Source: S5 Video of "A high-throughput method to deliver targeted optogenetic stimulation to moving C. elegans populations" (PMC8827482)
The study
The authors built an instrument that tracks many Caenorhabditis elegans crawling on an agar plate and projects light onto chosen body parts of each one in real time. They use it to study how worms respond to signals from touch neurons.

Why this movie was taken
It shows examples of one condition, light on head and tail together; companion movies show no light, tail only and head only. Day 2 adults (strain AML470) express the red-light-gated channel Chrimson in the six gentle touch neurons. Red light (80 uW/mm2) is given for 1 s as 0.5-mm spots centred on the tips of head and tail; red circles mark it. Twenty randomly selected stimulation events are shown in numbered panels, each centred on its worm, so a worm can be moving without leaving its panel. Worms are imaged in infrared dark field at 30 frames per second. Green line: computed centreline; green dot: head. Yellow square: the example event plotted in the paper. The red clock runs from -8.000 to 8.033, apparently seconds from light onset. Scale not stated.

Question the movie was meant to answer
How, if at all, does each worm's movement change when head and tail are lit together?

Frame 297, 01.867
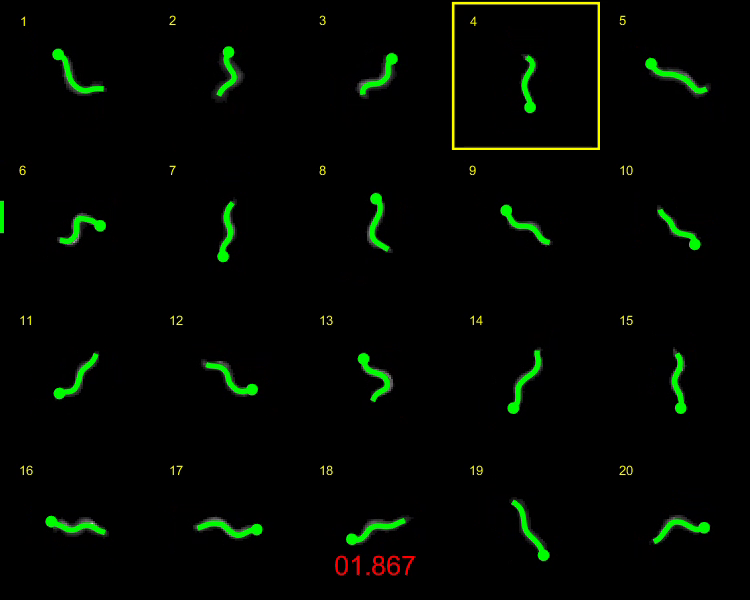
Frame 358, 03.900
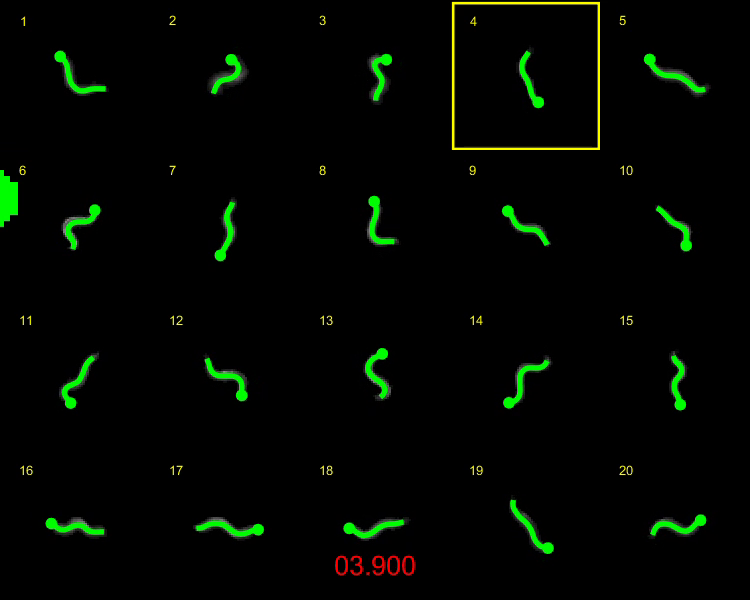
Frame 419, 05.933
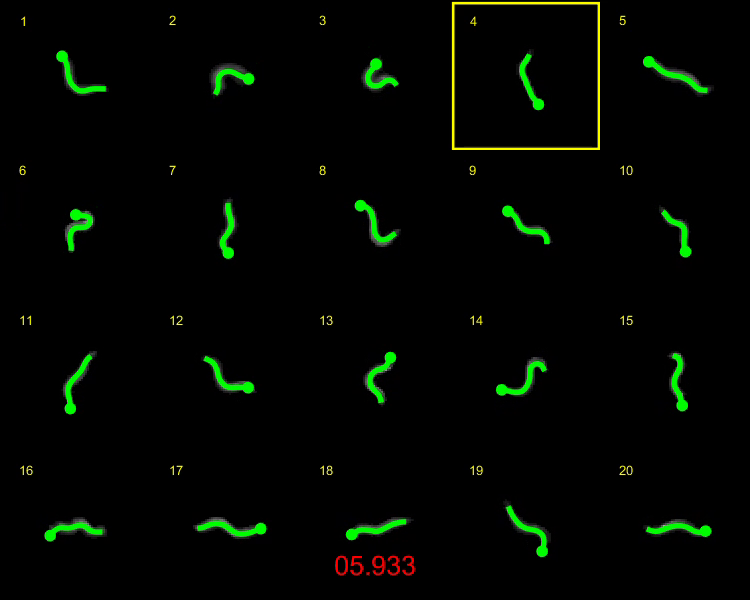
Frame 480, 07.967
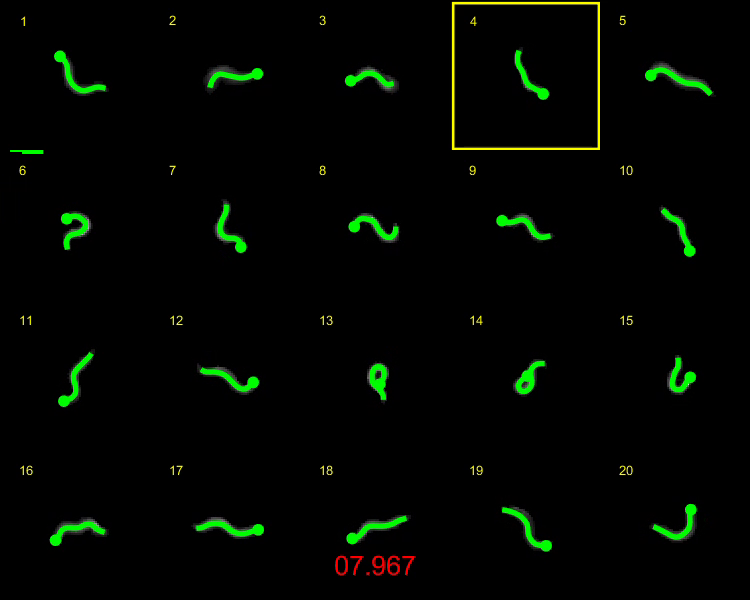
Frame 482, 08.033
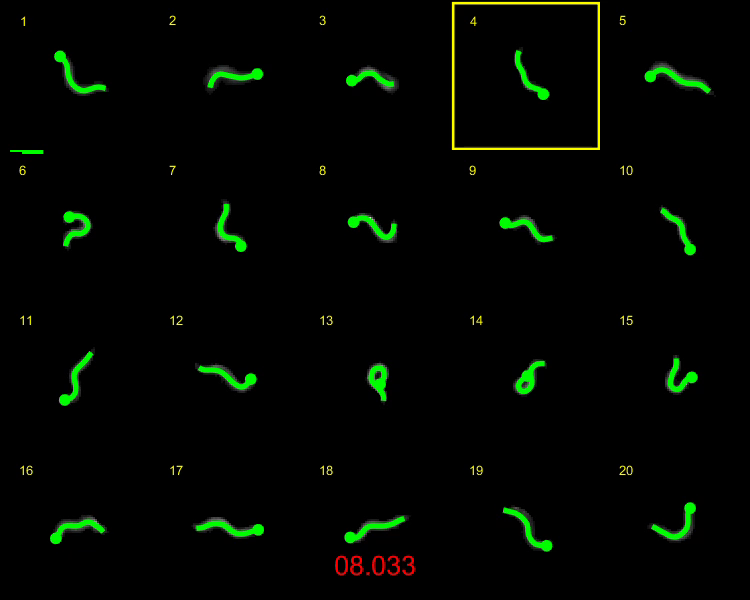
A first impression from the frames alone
A very deep bend starts at the tail during backing, travels to the head and reorients the animal. Seen: from about 4.8 to 5.3 s the tail bends until it touches the body. The fold then moves forward, the anterior body is folded by about 6.6 s, and by 7.1 s the worm lies in a new orientation. Known: omega turns usually begin with a deep anterior bend as the animal switches to forward movement. Inference: this may be a turn made during reversal by a large headward-travelling bend, which would need high-amplitude A-type output rather than head turning neurons. Self-contact makes the centreline less reliable here, and the backing began before light.

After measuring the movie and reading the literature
A backing worm bends deeply from the tail
While crawling backward, one worm makes a tight bend that starts near its tail and moves toward its head; its body turns both before and during that bend, and similar deep tail-started bends occur in other backing worms.

What cannot be tested comes first. Posture is unreadable at frames 386-402 and 432-442, no neurons are recorded, and dorsal and ventral sides cannot be told. The no-light movie has no long reversals, so it is no control.

What is seen: worm 3 crawls forward, pauses, and starts backing about one second before the light, when its waves switch from head-to-tail to tail-to-head. The published velocity plot agrees, if panel 3 is row 3. A bend starts at 0.82 of body length at frame 363, tightens until the back of the body merges, reappears at 0.62 as an open U, and reaches 0.38 by frame 431. The closed loop drawn at 390-398 is a tracing error. Probable tail contact is inferred. The marked head leads in forward movement and neither end jumps, so a swap is very unlikely.

Does the fold turn the animal? In part. Of about 130 degrees, 41 came before the bend appeared, 52 while it crossed the body and 40 afterwards, partly in unreadable frames. Its share is real but not the whole.

Is it special? Three of four movies contain 60 measurable tail-started bends in 17 worms. Their depths form one broad range; 17 are at least 7, in at least 9 worms. Worm 3's fold, 8.6 where readable, would rank fourth. The best match is worm 19 under tail light, with a hairpin starting at the tail and moving headward. Only worm 3 shows posterior self-contact.

Why the turn? In 17 reversals from 15 worms, rotation follows mean curvature times duration (r = -0.83; -0.78 without worm 3), and 103 forward runs show the opposite sign (+0.86), as geometry requires. Against this, 4 of 17 reversals turned the wrong way for their curvature, worm 8 turned 107 degrees with little net curvature, and duration alone also predicts turning (0.80). In worm 3 the bends became uneven only after the first pair. What made them uneven is unknown, and the A-type motor neuron idea stays untested.

The source authors noted tail bends in reversals being mistaken for turns; their opened figures show velocity or response rates, not posture. The nearest study found that reversal reorientation follows body asymmetry, and deep tail-to-head bends are known in ablated animals. What remains is one unusually tight example. A decisive test would resolve many self-contacting reversals and ask whether posterior bend depth has a separate peak.

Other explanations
1. A distinct reversal-turn programme: about 15%. For: self-contact, deepest bend of its series, 52 deg while it passed. Against: 60 bend peaks show no second group, though unmeasurable folds are missing from that test.
2. Head-tail label swap (really a forward omega turn): about 3%. Against: in worm 3 the marked head leads normal forward waves before light and the ends do not jump. The dot jump at 443 concerns the head-end fold.
3. Tracing artefact for the whole event: about 4%. True for the loop drawn at 390-398; the grey outline independently shows a U moving headward at 403-431.
4. Head-started omega or delta turn: about 3% as the fold's origin, because the bend is posterior first. A head swing could supply the last 25-40 deg at 432 onward; unresolved.
5. Light as cause of the fold: cannot tell. Backing began about 1 s before light and the fold came about 4 s after it. One worm, no control reversal in S2.

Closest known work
Nearest: PMC5030097 (Broekmans 2016, opened). In escape reversals, orientation change correlates strongly with mean third-mode (body-bend) bias. Same: turning while backing through uneven bending. Differs: reversal turns small on average, deep coil travels head to tail; no tail-started coil in passages read.

PMC8827482 (source, opened): tail bends in reversals mistaken for turns. Same phenomenon, no analysis.

PMC5780044 (Gao 2018, opened): 'posterior to anterior propagating deep body bends' during backing, in animals lacking premotor interneurons and B neurons. Same direction and depth; ablated animals.

PMC3614513 (Donnelly 2013, opened): omega turn starts with a steep ventral head bend on resuming forward movement. Differs in start and direction.

PMC13246447 (directed turning, opened): turns after reversals; no tail-started turn in passages read.

Left as new: a single worm in which a tail-started reversal bend becomes tight enough for probable self-contact.

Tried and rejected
First tracing run left no results; replaced by a faster one.

Head-tail swap was the first alternative; rejected by worm 3's own forward waves before light.

My earlier statement that the other side's bends stay near 5 was too strong: individual peaks are 6.1 and 5.8, and the first negative bend was only 4.6. 'About half the rotation before the fold' depends on when the fold is said to begin: 41 deg before it appears (frame 363), about 65 before it is tight (385).

By reversal, worm 3's peak ranks 6th of 20 with contact frames excluded. Forward against reverse posterior peaks have medians 5.0 (71 worms) and 6.8 (20 reversals); one forward worm reached 8.2, so deep posterior bends are not exclusive to reversal. Values under red spots (S5 worm 6, frame 264) may be less clean. Several bends come from the same worm.

